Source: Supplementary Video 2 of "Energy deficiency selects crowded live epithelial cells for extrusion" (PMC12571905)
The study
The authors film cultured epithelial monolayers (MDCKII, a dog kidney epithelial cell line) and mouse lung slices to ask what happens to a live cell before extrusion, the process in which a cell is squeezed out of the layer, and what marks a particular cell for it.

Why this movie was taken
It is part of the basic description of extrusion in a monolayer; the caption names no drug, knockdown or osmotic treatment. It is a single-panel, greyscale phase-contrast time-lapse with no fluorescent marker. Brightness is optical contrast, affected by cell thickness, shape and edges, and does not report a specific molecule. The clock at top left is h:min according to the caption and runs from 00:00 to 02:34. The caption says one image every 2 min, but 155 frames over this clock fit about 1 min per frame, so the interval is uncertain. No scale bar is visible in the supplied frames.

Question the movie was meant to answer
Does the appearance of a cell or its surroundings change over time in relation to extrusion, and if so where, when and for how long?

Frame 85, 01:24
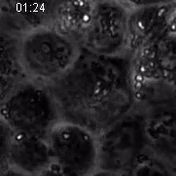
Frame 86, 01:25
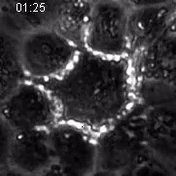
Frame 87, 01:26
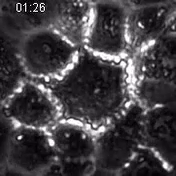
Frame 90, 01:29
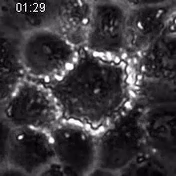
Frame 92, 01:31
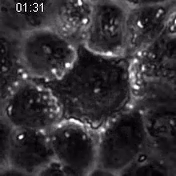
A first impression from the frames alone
Abrupt, reversible gaping and apparent shrinkage of one cell about 35 min before it contracts and extrudes. Seen: the borders are low-contrast at 01:24. By 01:25 intense beaded bright segments trace most of this cell's outline, and its dark body draws in to about a quarter below its earlier outline by 01:26. Most borders close by 01:31 and the lower one by 01:34. The same cell then contracts from about 01:59 to 02:03 and rounds up. The background names no osmotic treatment, and distant cells keep their contrast, so a culture-wide shock or focus jump is unlikely. Established: cells can shrink without an osmotic challenge by losing potassium chloride, with water following. Inference: a spontaneous, cell-specific volume loss opens the lateral spaces and may mark or prime the cell for extrusion. Bright bands blur the outline, volume is not measured, and this is one cell.

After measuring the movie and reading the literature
Cell borders flash bright before cell extrusion
In one filmed kidney epithelial cell the borders suddenly light up in a beaded bright outline for several minutes, about 35 minutes before the cell is squeezed out of its layer; the source paper reports this itself and shows, in other cells, that it goes with a brief loss of volume.

What cannot be tested comes first: this movie has no volume signal and holds one extruding cell, so neither volume loss nor any role in triggering extrusion can be established from it.

The event itself is real (1 of 1 extruding cell). In one frame step, 01:24 to 01:25, faint borders become an intense beaded outline; pixels well above the earlier level go from 43 to 2,715 to 4,825 and fall to 1,270 by 01:34. There is no shift or repeated frame, and sharpness away from the flashing borders is flat. The same cell starts to contract about 02:00 and rounds up by 02:07, some 35 minutes after the flash.

Three parts of the first reading do not hold as written. The earlier outline cannot be traced, and against the later one the loss is 14%, 31% or 38% depending on method. The flash is not confined to this cell: outer borders follow one frame later, in all four directions and at every threshold tried. And it reverses only in part: target borders keep about a third of their extra brightness, and the cell stays dark and sharply rimmed until it extrudes.

The proposed cause is the paper's own conclusion. Its text cites this movie for a transient brightening of about 6.5 minutes before extrusion and links it, in other cells, to volume loss by GFP and calcein. Figure 1e appears to show this cell; Fig. 1b plots a similar delay. About 70% of extruding cells shrink first, against 8 of 750 that shrink without extruding. Yet the authors accept that such brightening need not always mean shrinkage, so a shape change remains the main rival.

Other movies give modest support. One hypertonic cell followed closely repeats the sequence; the single apoptotic target does not flash. Against a strict link, a few borders elsewhere in the apoptotic field flash without visible extrusion, partial bright borders appear at the edge of the isotonic field, and rims in the depolarisation movie are not clearly beaded.

What is left as new is small: a one-frame outward lag to borders between neighbours, in one event, cause unknown. The hypertonic cell shows no such spread, and Fig. 1a already displays bright neighbour borders without comment. The finding is genuine but is the paper's central observation, and it scores low.

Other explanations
(a) Shape, height or border-tension change without net volume loss, as main cause: 0.15. For: phase contrast reports shape, the cell stays dark and sharp-rimmed after the flash, a referee raised it, and in Fig. 1h the early-shrinkage rates under GsMTx4, Y-27632 and blebbistatin look lower than in untreated extruding cells, though above non-extruding ones (read by eye). Against: the paper's GFP and calcein volume falls in other cells. Test needed: volume in this cell; cannot be run.
(b) Several cells shrinking together, or neighbours being pulled: 0.05 as main cause. For: outer borders flash. Against: target borders lead (82% against 23% of peak at f86) and stay bright longest. Neighbour areas could not be measured.
(c) Culture-wide osmotic shock or medium addition: 0.02. Against: the outward order and a single extruding cell. The wider dish is not visible.
(d) Focus, exposure or splice: 0.01. Against: flat off-flash sharpness, registration and no repeated frames.
(e) Mitotic rounding or apoptosis: 0.02. No division by 02:34, but the movie ends 27 min after rounding; no death marker here. The apoptotic target of Video 3 lacks the flash (0 of 1).

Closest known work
Nearest: PMC12571905 (opened; source): same movie, event and explanation, with volume, channel and extrusion tests. Left over: only the one-frame outward lag to borders beyond the cell, and the lasting residual contrast, in 1 event. PMC10656516 (opened, targeted passages): osmotic stress opens microlumens at adhered vesicles, likened to embryonic cell contacts; a possible physical account of the beading, but no epithelial monolayer or extrusion. PMC7619646 (opened, targeted search): crowding-induced extrusion in bronchoconstriction; no match for shrink, phase or junction. PMC13621968 (not opened, abstract opening only): starvation-induced extrusion; no flash mentioned there.

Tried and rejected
Pre-flash outline by watershed and by rays: both failed, so no true before/after shrinkage is given. Neighbour areas by watershed jump between frames, so neighbour shrinkage is untested. The idea that outer borders only cross the brightness threshold later was tested with five thresholds and own-peak scaling and rejected for this event. The worry that the far-field sharpness rise meant refocusing was tested by masking flash pixels and rejected. The automatic rise detector in other movies mixed rounding cells, slow rims and a Video 3 brightness jump at frame 4 with flashes, so presence there was judged by eye. First script failed on an import.

